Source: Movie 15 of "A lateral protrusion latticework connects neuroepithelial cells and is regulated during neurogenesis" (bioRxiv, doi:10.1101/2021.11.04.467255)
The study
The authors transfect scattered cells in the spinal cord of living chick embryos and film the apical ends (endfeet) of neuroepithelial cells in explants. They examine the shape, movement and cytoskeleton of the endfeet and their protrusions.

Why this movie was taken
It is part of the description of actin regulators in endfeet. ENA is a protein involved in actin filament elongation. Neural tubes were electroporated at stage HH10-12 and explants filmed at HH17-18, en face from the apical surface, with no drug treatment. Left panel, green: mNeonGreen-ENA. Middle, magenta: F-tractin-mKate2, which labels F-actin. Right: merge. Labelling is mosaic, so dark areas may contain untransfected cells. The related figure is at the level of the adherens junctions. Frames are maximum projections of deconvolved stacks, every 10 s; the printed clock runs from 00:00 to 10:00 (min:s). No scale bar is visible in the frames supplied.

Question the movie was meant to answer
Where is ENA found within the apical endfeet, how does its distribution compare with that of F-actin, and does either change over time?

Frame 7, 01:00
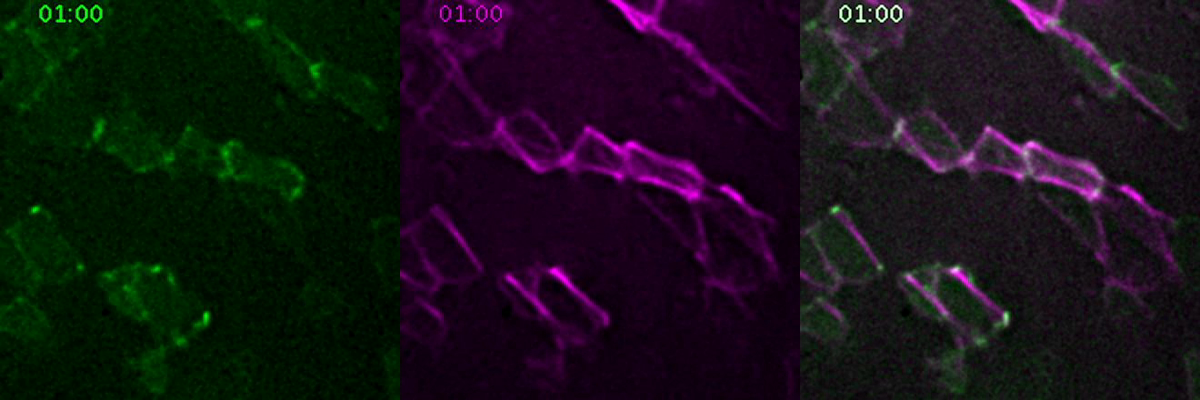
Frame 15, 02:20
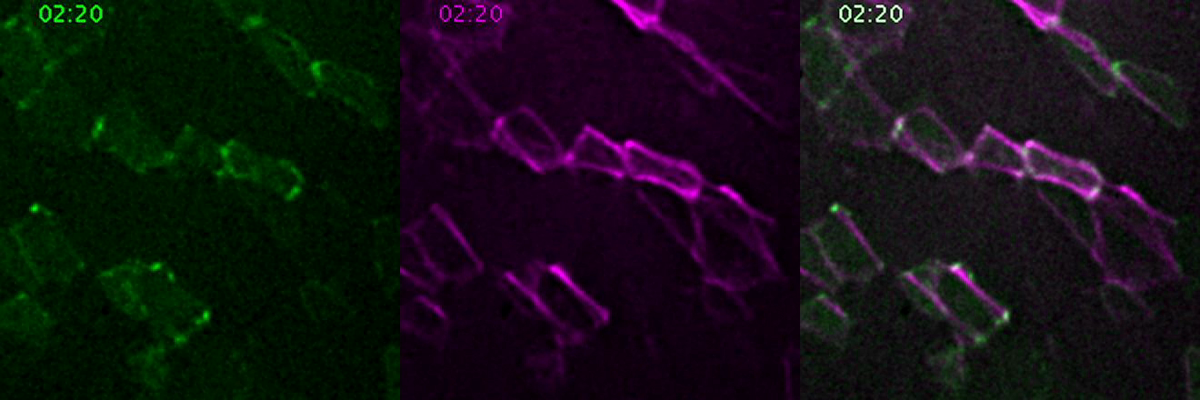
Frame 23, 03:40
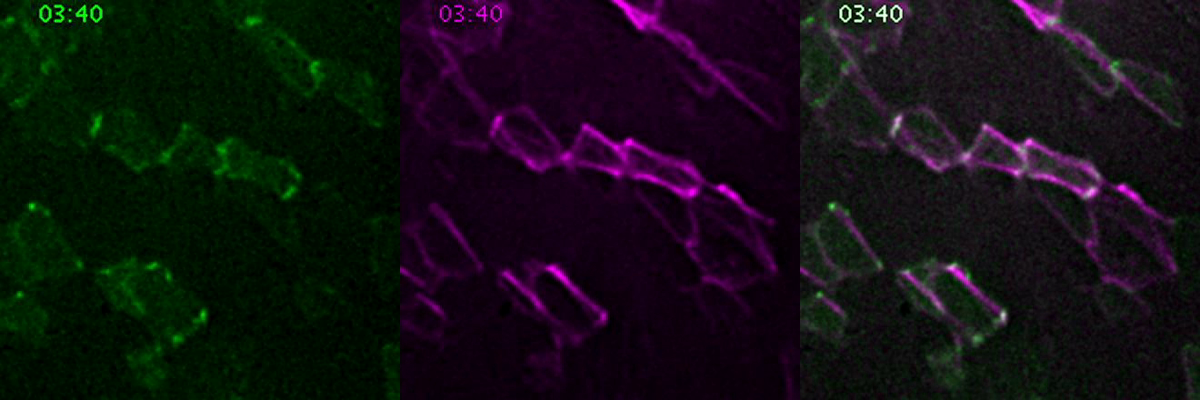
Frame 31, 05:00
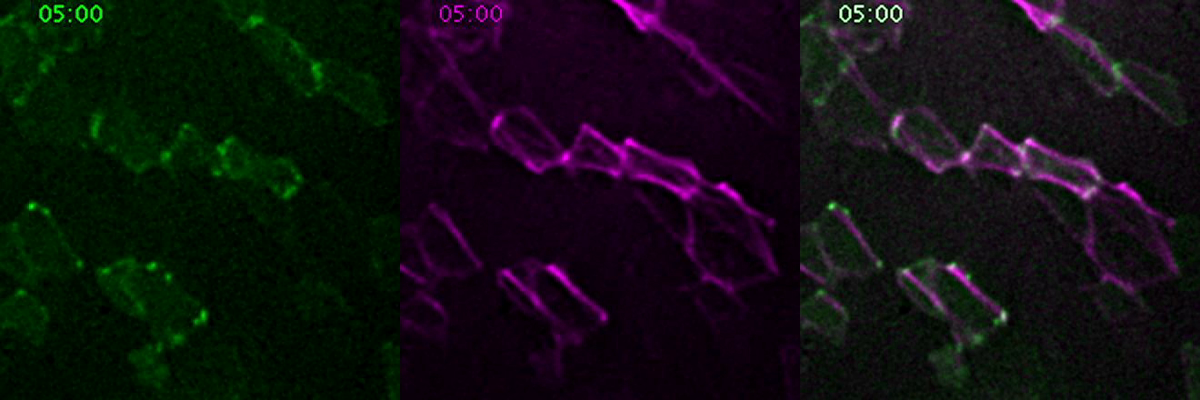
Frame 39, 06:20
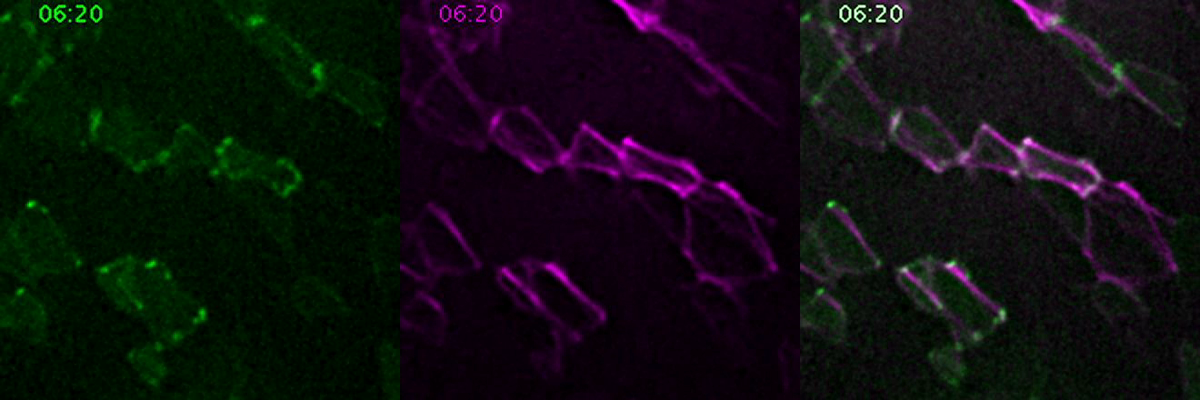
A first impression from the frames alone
A cell corner travels as the wedge-shaped neighbour is shortened, while the large endfoot gains border beyond it. The frames show more than a border bowing outward. At 00:00 the two sides of the wedge run to a distant tip. By about 03:40 a distinct kink marks where they meet, and afterwards the near border is steeper above it, with a longer single border continuing beyond it towards the small endfoot below. The meeting point has moved towards the wedge. The wedge's tip may be withdrawing while the large endfoot and an unlabelled cell zip together behind it, which would be an early step of neighbour exchange or apical withdrawal. Vertex sliding is known in remodelling epithelia, but this cause is inferred. A tilting surface or a changing projected depth could mimic it.

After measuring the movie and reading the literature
Cell corner slides half a micrometre between neighbours
In a ten-minute film of the inner surface of the chick spinal cord, one corner where a wedge-shaped cell meets a larger cell shifts by about 0.6 micrometres, so that the wedge becomes shorter and blunter without clearly shrinking; it was seen once, and sliding along the larger cell's edge is the likeliest but unproven reading.

The test that would settle this, single z planes with a junction marker, cannot be run on these projections. What follows is one corner in one movie.

A wedge-shaped endfoot hangs below the bright central row, between a large endfoot on its right and an unlabelled cell on its left. At first its two sides converge towards a thin tip near the small endfoot below; later they meet at a clear kink further up. A two-segment fit places the kink 20-21 px from the lower junction at frames 2-5, 34 px at frame 22 and 31 px at frame 59, a net shift of about 0.6 µm at 17 px per µm. Nearly all of it happens by 03:30, then partly reverses and holds. The ENA-labelled tip, a separate channel, retreats about 0.5 µm over the same minutes. Below the kink, two lines near the resolution limit become one.

Some measurements limit this. Extrapolating the wedge's straight sides gives the same sign in 12 of 12 fit windows, but sizes from 3 to 19 px and a later timing, probably because the border is curved midway. The border with the wedge shortens and the border beyond it lengthens, yet whether their total is conserved depends on where the lower junction is placed, about 84 or 94 px at the end against 85 at the start. I no longer claim conservation.

Drift does not explain it. Relative to two reference corners the kink moves 14.0 px; 16 other marked points give 0.9-10.6. The VASP movie, the only other one that could be tested, shows no residual above 7.2 px.

The reader's interpretation is half right. Local sliding with the wedge tip closing is the best reading, at about 0.55. Apical withdrawal is not supported: wedge area fell only 3-6%. Neighbour exchange was not seen. A tilt of this one membrane in the projection remains possible, although the right border stays put and the near border does not broaden. So does withdrawal of a sub-apical protrusion, of the kind shown in the paper's Figs 4 and 5. Cause, force and any role of actin or ENA are untested.

The paper uses the movie to place ENA at adherens junctions and shows one early still in Fig. S2D. The nearest known result is vertex sliding in the fly germband (PMC6037471), with junction remodelling also filmed in frog neural plate (PMC6115189). What is left as new is the setting alone: a small, ordinary example.

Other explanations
1. Changing projected depth or local tilt of this lateral membrane, about 0.3. For: ten sections 0.5 µm apart are projected, so by geometry a tilt of about 10 degrees over 5 µm could shift a line by about 0.9 µm; haze and a second contour inside the large endfoot's right side change over the movie. Against: right border moves 2.3 px or less relative to B at rows 38-56, so rigid tilt fails; near border does not broaden (sigma 3.0 to 2.7 px). Tilt of this border alone is not excluded.
2. A sub-apical lateral protrusion or the wedge's tip being withdrawn below the junction, about 0.15. For: Fig. 4 shows protrusions growing along neighbours' edges, and Fig. 5 shows F-tractin and ENA in protrusions; the wedge's thin tip is of that size. Against: Fig. S2D is described as adherens-junction level, though the movie is a projection.
3. Whole-field drift or uniform strain: rejected.
4. Fading of the far border (amplitude 29 to 11) creating a false kink: unlikely, since the near border itself moves left 12-20 px at rows 28-48 and the kink fit uses only the near border and its continuation.
5. Delamination of the wedge: not supported, area falls 3-6%. Neighbour exchange: not seen; no labelled contact is lost or gained in ten minutes.

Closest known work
Nearest: PMC6037471 (passages opened): vertices slide along cell peripheries in the Drosophila germband, one border shortening while the next lengthens with their total conserved. Same: one border shortens and the next lengthens. Differs: many events, membrane marker, leads to intercalation; here one event, conservation not established. Left as new: only the setting, chick spinal cord at HH17-18.
PMC6115189 (passages opened): junction shrinkage and T1 transitions filmed in Xenopus neural plate; differs in being complete polarised exchanges.
PMC6918779 (passages opened): T1 transitions in a vertex model of mouse neuroepithelium; simulated.
PMC8995095 (passages opened): published source paper; not reported.
PMC5945229 (abstract opening only): prospective neurons rapidly reduce apical surface; this wedge does not.

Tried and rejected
Brightest-pixel and chained-template tracking of corners failed. Path merging gave failures in many frames. Ridge-stem intersection for Q was noisy; box registration replaced it, and a smaller patch disagrees with it. Green tip threshold failed in part of frames 40-52, and the right border at row 28 was misassigned in frames 29-33. Conserved border length was claimed in my first version and is withdrawn as unproven, because it depends on Q. The late timing of the extrapolated corner is judged a bias of the curved border, because the two-segment fit moves early. Drift and affine strain do not explain the movement.

